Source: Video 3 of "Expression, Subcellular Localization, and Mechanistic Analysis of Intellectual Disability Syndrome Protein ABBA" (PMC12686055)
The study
The authors map where the I-BAR domain protein ABBA (Mtss1l/MTSS2) is found in the rodent brain, and use cultured rat hippocampal neurons to test how it relates to membrane lipids, actin regulators and dendritic protrusions.

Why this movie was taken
To test how ABBA localization relates to polymerized actin. A dendritic segment of a living primary rat hippocampal neuron, transfected with GFP-ABBA (overexpressed ABBA) and RFP-LifeAct (filamentous actin marker), is imaged by confocal microscopy at 37 °C. The neuron was recorded for 10 min before and 20 min after adding 5 µM latrunculin B, a drug that sequesters actin monomers. Three panels show the same dendrite: left, GFP-ABBA in grey; middle, RFP-LifeAct in grey; right, merge, apparently with GFP-ABBA in green and RFP-LifeAct in magenta. No clock, scale bar or mark of drug addition is visible in the frames supplied; the frame interval is not stated.

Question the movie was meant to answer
How do the distribution and movement of GFP-ABBA and of filamentous actin compare before and after latrunculin B is added?

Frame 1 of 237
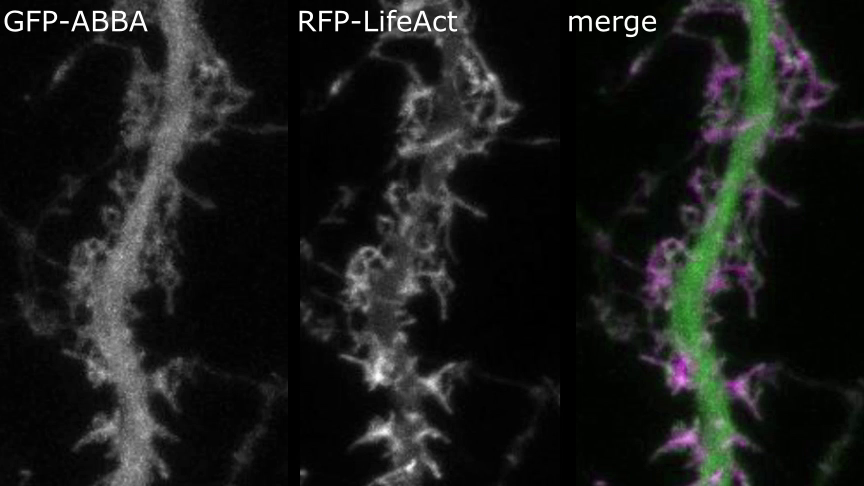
The dendrite of this hippocampal neuron carries a dense fringe of thin, branched and looping protrusions, the kind of membrane that an I-BAR protein and actin would be expected to shape together. I-BAR domains are known to bind phosphoinositide-rich membrane and favour outward-bending tubes, while the WH2 motif in this family can bind actin monomers. Polymerizing filaments push and support such protrusions, and constant turnover lets them extend, bend and retract. Latrunculin B will sequester monomers, so filaments should disassemble as turnover proceeds; the test is whether ABBA's place in the protrusions depends on that actin.

This first frame should represent the untreated state. LifeAct is concentrated in the protrusions, brightest in spiky, broad-based clusters beside the shaft, and weak in the shaft itself, so most detectable filamentous actin lies in the periphery. GFP-ABBA follows the same filopodia-like processes and loops but also fills the shaft, probably as a large cytosolic pool; because the shaft is thick, its brightness need not mean specific enrichment there. The two proteins therefore share the protrusions but differ in their balance between protrusion and shaft. Overexpressed ABBA may contribute to the fringe's elaborate shape, though no control dendrite is shown, and motility cannot be judged from one frame.

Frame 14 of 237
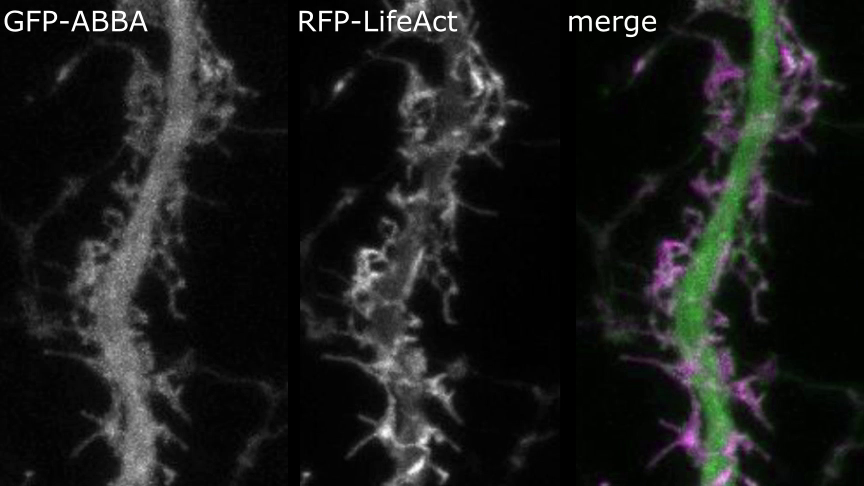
The untreated dendrite is remodelling its actin-filled protrusions while the shaft stays in place, as expected if filaments are continually assembling and disassembling. In the lower part of the segment, the compact LifeAct-rich cluster beside the shaft has lost its bright core, and a longer, thin process now reaches outward from it. Higher up, the bright transverse LifeAct bundle has faded, a straight one has appeared along the shaft edge, and a neighbouring tangle has opened into a looped chain. Actin is therefore being redistributed among structures, with no general loss.

GFP-ABBA follows the new process and the rearranged loops, so membrane, ABBA and actin move together here. Along the straight bundle ABBA rises only weakly above the bright shaft, so it is unclear whether ABBA avoids that bundle or is simply masked there by the shaft's large pool.

All this appears as one step between repeated images, probably about half a minute apart, so the order of events is unresolved and a slight focus shift may contribute.

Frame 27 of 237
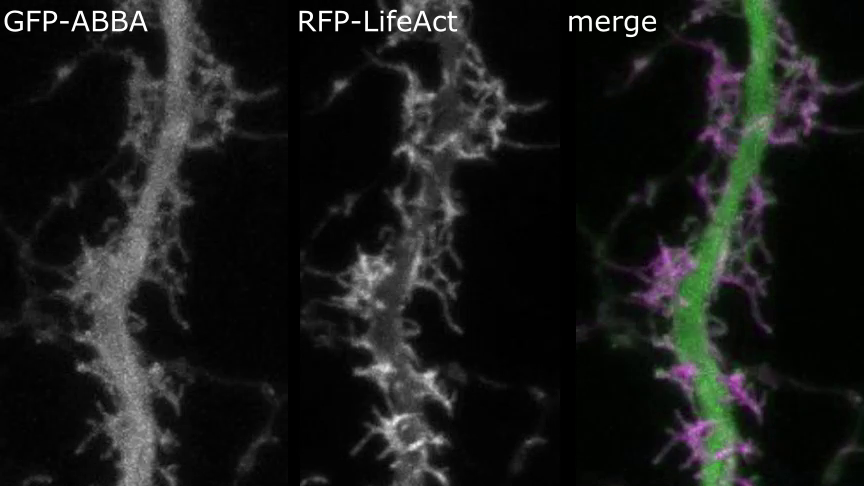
The untreated dendrite keeps rebuilding its fringe, and individual protrusions prove short-lived. The long process noted earlier in the lower segment first thickens, then retracts, leaving a broad LifeAct-rich patch at its base that shrinks to a compact, spiky tuft. GFP-ABBA disappears from the vacated space with it, leaving no persistent ABBA-marked tube. Meanwhile, near the top, another process lengthens outward carrying both proteins. Growth and retraction are therefore local, probably reflecting a shifting balance between filament assembly, disassembly and retrograde flow.

The looped cluster midway along the shaft holds its form through most of the interval, then becomes a spiky tangle in the latest image. Its ABBA signal follows the new outline, though the interior is less resolved. The shaft-edge actin bundle persists, and local ABBA along it is now clearly somewhat higher than on the other side of the shaft, so this bundle does carry some ABBA, probably with the membrane beside it. LifeAct remains strong overall, so nothing yet suggests latrunculin action.

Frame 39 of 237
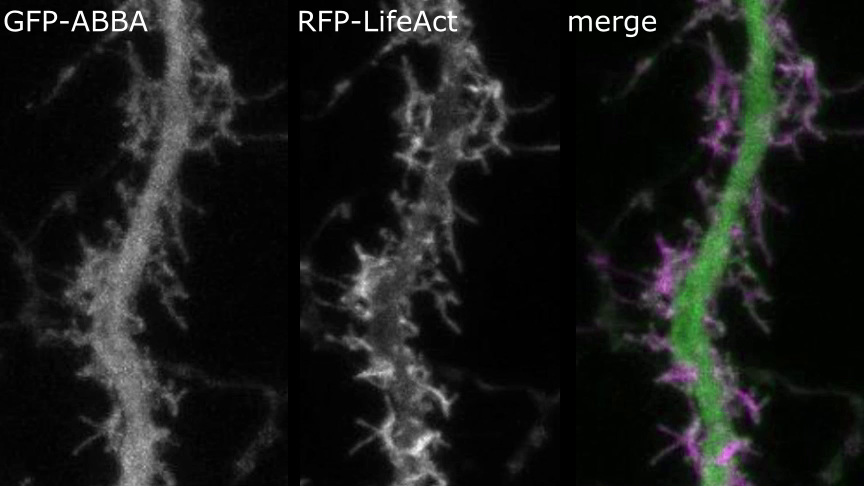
The dendrite is still turning over its actin locally, with no general collapse, so this fits continued untreated behaviour. The straight LifeAct bundle along the shaft edge first breaks into fainter strands and is no longer distinct by the latest image. The weak ABBA rise that went with it shrinks too, while the shaft's overall ABBA is unchanged. Most shaft ABBA therefore does not depend on that bundle, though a small part probably went with it.

In the protrusions, the two proteins again change together. The tangle midway along the shaft opens into angular loops, then becomes a narrower set of spikes with a bright actin edge. On the opposite side, a straight process emerges from the mesh, and the small loop below flattens against the shaft into a short stub. Near the top, an upright spike carrying both markers replaces a curved process. Probably, filament assembly and crosslinking push and straighten membrane in some places while disassembly lets it fold back in others. ABBA follows the reshaped membrane, but its dependence on actin is still untested.

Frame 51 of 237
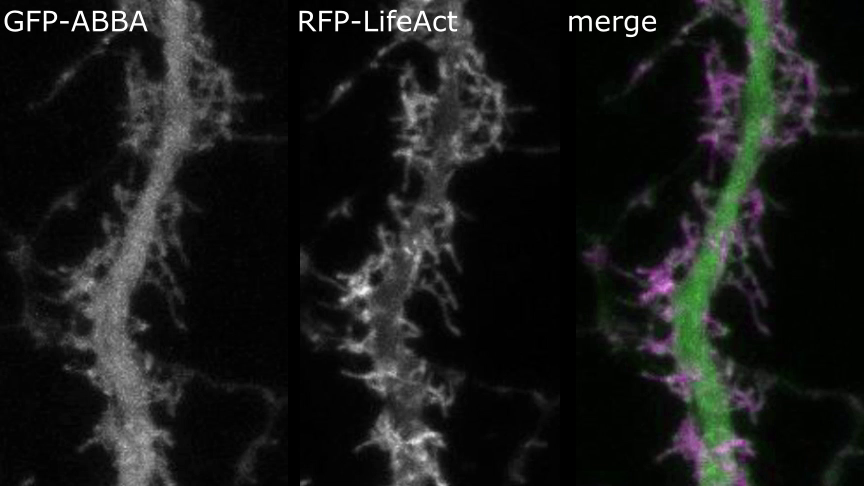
The dendrite is still reorganizing its actin faster than it changes its overall protrusion coverage, consistent with ongoing untreated turnover. Near the top, the bright LifeAct node disperses into a more even lattice of loops, and GFP-ABBA outlines the same lattice. In the lower segment, the thick curved LifeAct bundle dims first and is then replaced by a tuft of thin branches, while the wedge-shaped cluster opposite narrows into finer strands. Filaments are probably being unbundled and rebuilt, although movement out of the focal plane could contribute.

Midway along, the compact tangle resolves into outward-pointing fingers; across the shaft, a branched process forms a loop with a long tip, also marked by ABBA. New LifeAct strands lie over the shaft there with only a slight ABBA rise. They could be protrusions seen end-on or lying across the shaft, or bundles under its membrane; the shaft's own ABBA is too bright to decide. The protrusions retain strong LifeAct, so latrunculin action is not evident.

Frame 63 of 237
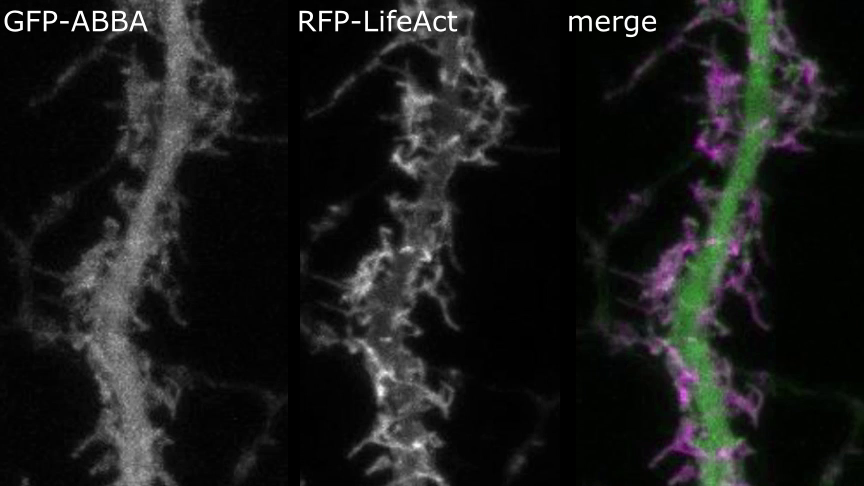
The dendrite is still moving filamentous actin from one structure to another, and LifeAct remains strong overall, so nothing yet suggests latrunculin action. In the lower segment, the transverse LifeAct strand over the shaft gives way to a bright bundle along the shaft edge. That bundle persists into the latest image, when a new strand crosses the shaft toward the branched process opposite. GFP-ABBA has no comparably bright line along either structure, although it still marks the branched process.

Midway along, the outward-pointing fingers first gather into a dense, LifeAct-bright wedge, then loosen into a mesh that ABBA also outlines. Across the shaft, the branched process is remodelled near its base while its long tip survives, so neighbouring protrusions turn over at different rates. Near the top, the even lattice becomes a patchier set of bright nodes and spikes.

Crosslinking and local assembly probably build the bundles, and severing and disassembly loosen them, though focus may contribute to the latest step. ABBA again follows protrusion shape more closely than actin density.

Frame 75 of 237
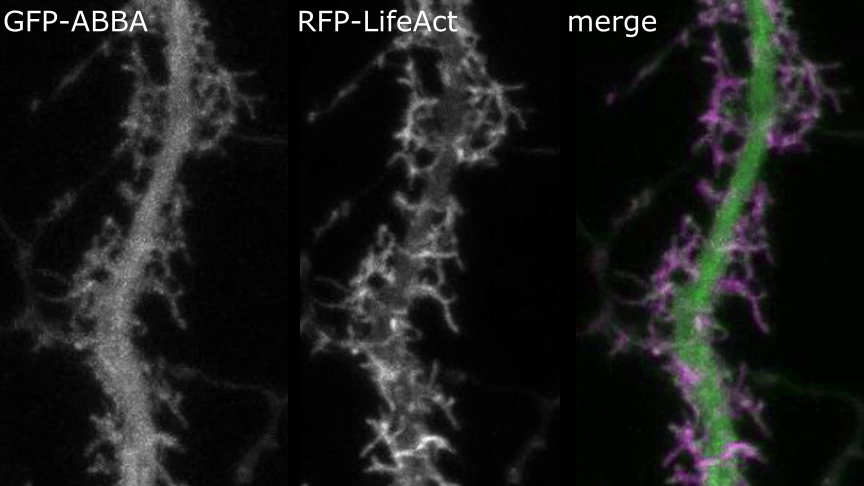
The dendrite is opening dense actin clusters into thinner branched protrusions, and filaments stay abundant, so this still looks like untreated turnover. Midway along, the LifeAct-rich wedge first loosens into open loops, then splays into separate spiky branches. Near the top, the mesh below the dense cluster first opens into a ring; the cluster itself then gives way to a lattice of fine struts. GFP-ABBA outlines these rings and branches, so the membrane is probably being reshaped as filaments unbundle and reassemble, although sharper focus in the latest image may exaggerate the openness.

Some actin assemblies are brief: a bright LifeAct node at the shaft edge above the bend is sharpest in the middle of the interval, with a small ABBA spot at the same place, and then thins to a strand. The lower shaft-edge bundle also fades, while a strand across the shaft below it brightens and persists, with little ABBA rise. ABBA's local enrichment therefore varies from one actin assembly to another over the shaft, which separates its distribution from actin density but does not show that ABBA is independent of actin.

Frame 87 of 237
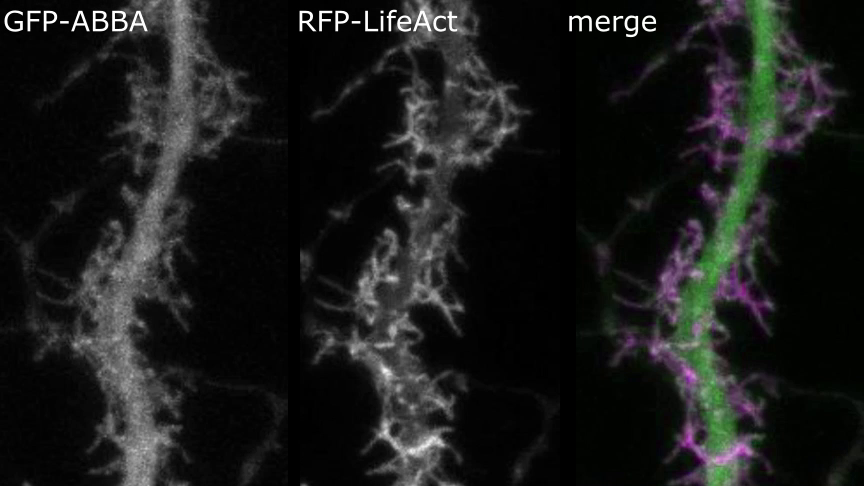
The dendrite is still rebuilding its actin network, with two separate rearrangements. Near the top, a LifeAct-bright pair of spikes first grows outward while a bright node forms across the shaft; the spikes then shorten and dim, and the node disperses. Midway along, the branched cluster curls into a hooked loop that persists, and GFP-ABBA outlines it, so here membrane and actin again reshape together. Across the shaft, a transverse LifeAct strand disappears, and the long curved process is replaced by a splayed, branched wedge. In the lower segment, the bright crossing bundle breaks up and then re-forms as a curved arc, with no equally distinct ABBA line.

Some upper structures look fainter, but new bundles are still forming, the fringe keeps its overall LifeAct, and it changes as much from image to image as before. This is still the untreated behaviour: filaments are being disassembled and replaced at about the same rate.

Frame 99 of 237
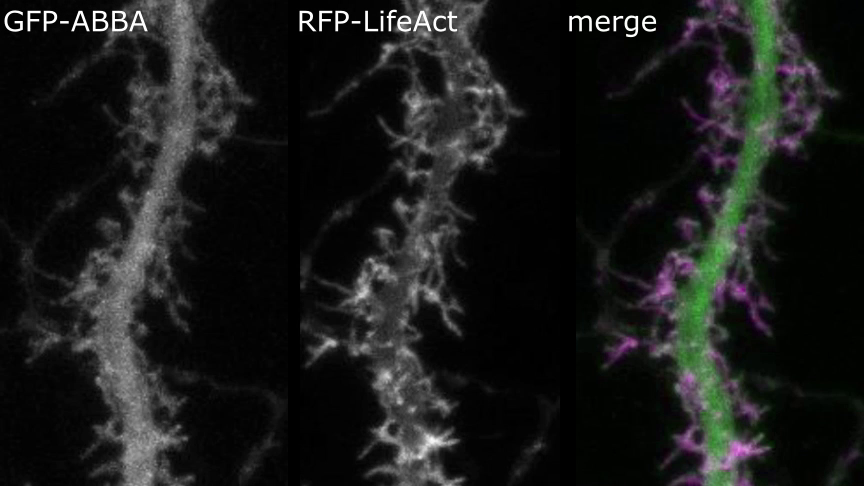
The dendrite is exchanging the actin bundles that lie over its shaft while it still builds protrusions, so local turnover explains the interval. In the lower segment, the LifeAct arc crossing the shaft breaks up first, leaving by the latest image a bright, spiky tuft at one edge. Two short transverse strands higher up disappear as well, but new strands and small spots appear over the lower shaft, so the amount of structured LifeAct there does not fall. ABBA in the shaft shows no comparably strong rearrangement, though a focus shift could contribute to the strands that come and go.

Midway along, the hooked loop divides into a small separate loop and a compact, LifeAct-bright arch; the loop then becomes a bent stub and the arch opens into branches. Across the shaft, the splayed wedge narrows to a fork-tipped process, with finer branches nearby later. Near the top, a process extends outward. GFP-ABBA follows these outlines.

Continued extension and undiminished filament signal show that monomers remain available for assembly.

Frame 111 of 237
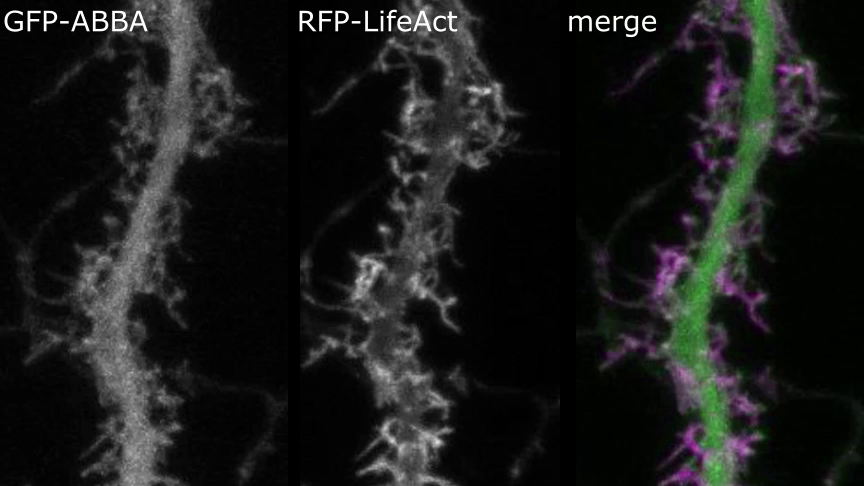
The dendrite is still taking actin assemblies apart and building new ones, so its monomer pool is not depleted. In the lower segment, the LifeAct-bright tuft at the shaft edge disperses first, while a dense, fan-shaped patch forms higher up on the opposite edge. By the latest image that patch has dimmed and spread into a broad, sheet-like border that GFP-ABBA also fills faintly. Below it, spikes carrying both proteins have lengthened outward.

Midway along, the arch curls around a bright node, then condenses into a compact, ladder-like cluster. Across the shaft, the fork-tipped process first straightens and extends, then shortens and bends, with ABBA following it. Near the top, short bright LifeAct bars appear without equally bright ABBA, probably newly bundled filaments.

The sheet suggests that actin assembly here can make a lamella-like border as well as filopodia, with ABBA on both. Overall fringe LifeAct is unchanged, so nothing points to drug action.

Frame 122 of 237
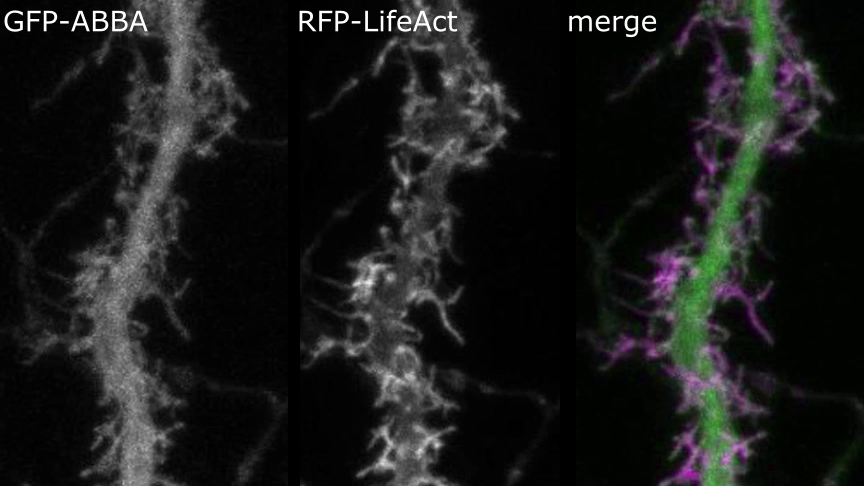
The dendrite is still lengthening actin-filled protrusions, so its filaments are being renewed normally. Opposite the ladder-like cluster, the bent, forked process becomes longer and smoother, with an arched base, and GFP-ABBA follows its new outline. The cluster itself opens into closely spaced, LifeAct-bright fingers, with thin processes running outward beside it; probably its crosslinked filaments have been partly unbundled and rebuilt.

Lower down, the sheet-like border has gone, its ABBA along with its LifeAct, and narrow spikes remain. This again suggests that ABBA there marks protruding membrane rather than a lasting scaffold. A small LifeAct ring now overlies the shaft nearby with a modest ABBA rise at the same place, so it may be a folded protrusion lying over the shaft, while the bright bars near the top have broken up.

These changes come as one step, so their order is unknown, and sharper focus may make strands look thinner. The size of the step matches the earlier ones, so turnover has not slowed.

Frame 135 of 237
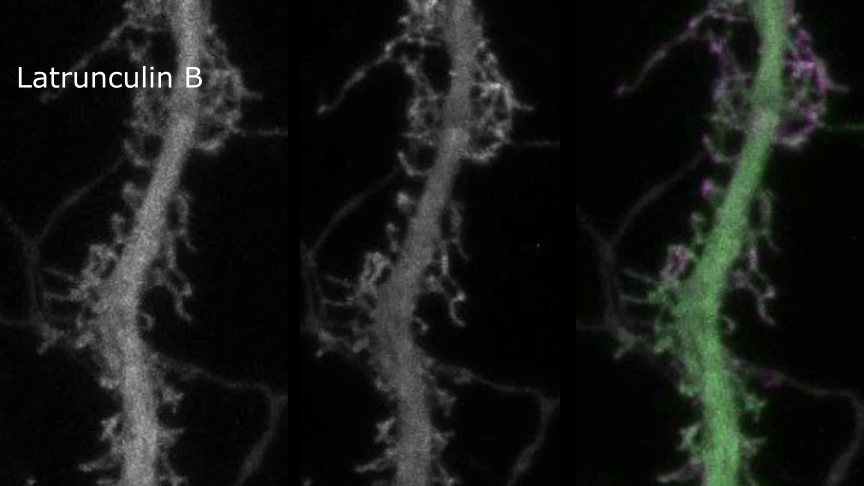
The dendrite is now losing filamentous actin, first over its shaft and then from its protrusions, and the text "Latrunculin B" replaces the panel titles during this interval. The first post-drug image probably comes with the step just before the text: the whole dendrite is displaced, as after an interruption to add the drug, and the text appears while that same image is still shown. In this one step the LifeAct strands over the shaft vanish, the shaft signal becomes smooth and its mean rises by about a tenth. That fits filaments disassembling as latrunculin traps their monomers, with freed LifeAct spreading through the cytoplasm, though refocusing to mid-shaft may also hide surface strands.

The fringe responds more slowly: the bright LifeAct fingers midway along fade stepwise to dim loops, and fringe LifeAct falls by about 30% in all. Bleaching is not the main cause, because the shaft stays evenly bright.

GFP-ABBA keeps its level in the fringe and still outlines those loops and the hooked process opposite, so it is not lost with the filaments. The outlines also change much less from image to image than before, probably because assembly is stalling. Some LifeAct remains, especially near the top, so ABBA's independence of actin is not shown.

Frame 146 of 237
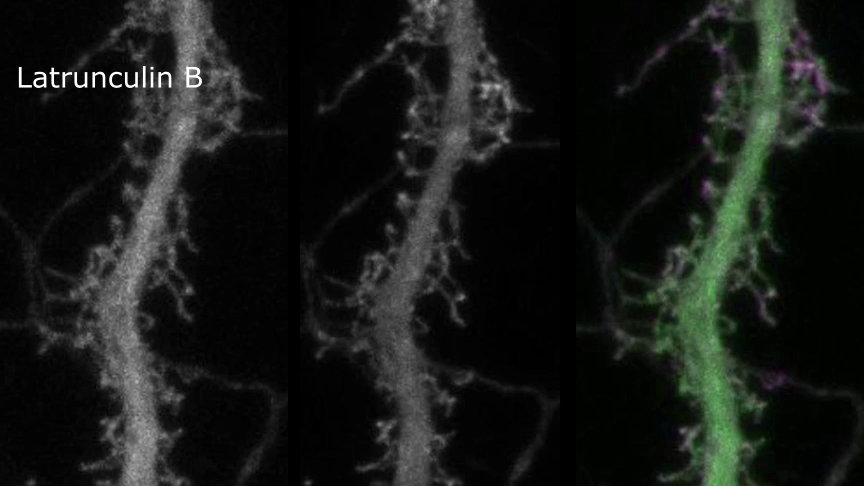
The dendrite's protrusions are now nearly frozen, which fits filament assembly being stalled for lack of free monomer. Over this interval there is only one small step of change, whereas comparable steps before the drug rebuilt whole clusters. The loops midway along keep their arched form but lose more LifeAct, as does the patch at the base of the hooked process opposite, whose tip bends slightly into a straighter line. No new process grows out.

GFP-ABBA still outlines both structures, and their overlay shifts toward ABBA as LifeAct fades. Membrane tubes and their ABBA therefore outlast much of the detectable filamentous actin here, perhaps held by adhesion, residual filaments or ABBA's own membrane binding.

Depolymerization is incomplete and uneven: bright LifeAct bars persist in the upper cluster, with no equally bright ABBA, and probably contain slowly exchanging, crosslinked filaments that latrunculin depletes late. ABBA's shape-following thus survives partial actin loss, but independence from actin remains unproven.

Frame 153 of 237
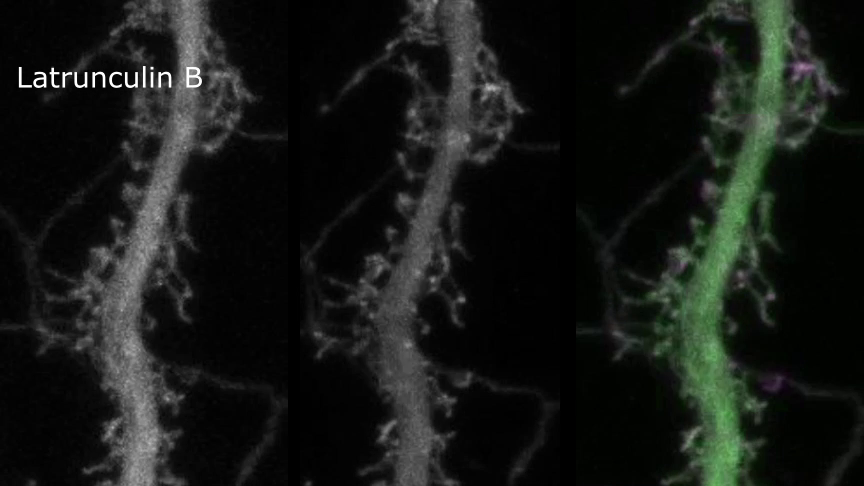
The dendrite's protrusions stay largely in place, and their loss of filamentous actin levels off at roughly 60% of the untreated LifeAct signal, as expected if the fast-turning filaments have gone and a slower or crosslinked set remains. Change comes in two small steps, with little between them. In the first, LifeAct falls along the hooked process, so GFP-ABBA dominates its overlay, while a LifeAct spot remains at its bend. In the second, the mesh at its base contracts into compact spots and a small loop beside the shaft shrinks to a stub; ABBA still traces the hook.

The LifeAct-rich knob higher on the opposite side becomes broader and less LifeAct-dominated, perhaps as its actin core loosens and the membrane rounds up. In the upper cluster, LifeAct now stands out mainly in one bar, and small LifeAct spots appear over the shaft, possibly remnants of disassembled bundles or a focus effect.

Most outlines thus persist, with ABBA near its untreated level, on much less actin; the residual actin could still support them.

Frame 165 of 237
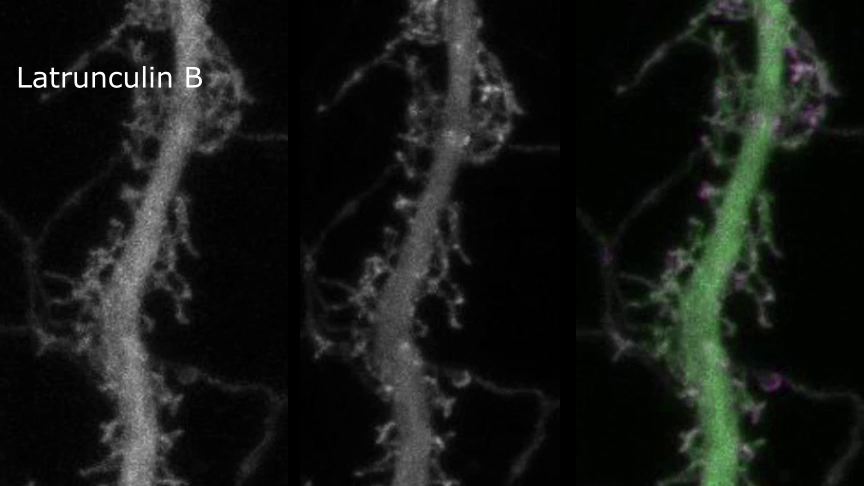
The dendrite keeps its arrested protrusions while its remaining filamentous actin becomes concentrated in small foci, probably because dynamic filaments have gone and stabler, crosslinked ones persist or coalesce. The outlines hardly move except in two small steps. In the first, LifeAct in the arched cluster midway along resolves into spots around the loop, and the stub across the shaft opens into a small hook. In the second, the knob higher up, which had broadened earlier, shrinks to a compact LifeAct-rich spot with little matching ABBA, and several foci stand out in the upper cluster. A focus change may sharpen this second step.

The swelling on the thin process beside the lower shaft rounds up with a LifeAct-bright rim; GFP-ABBA marks it only faintly. Perhaps its membrane relaxes as internal actin support weakens.

ABBA still traces the long hooked process and most branches without gathering into the actin foci. Its distribution therefore follows surviving membrane shape better than residual actin, though those filaments could still help hold that shape.

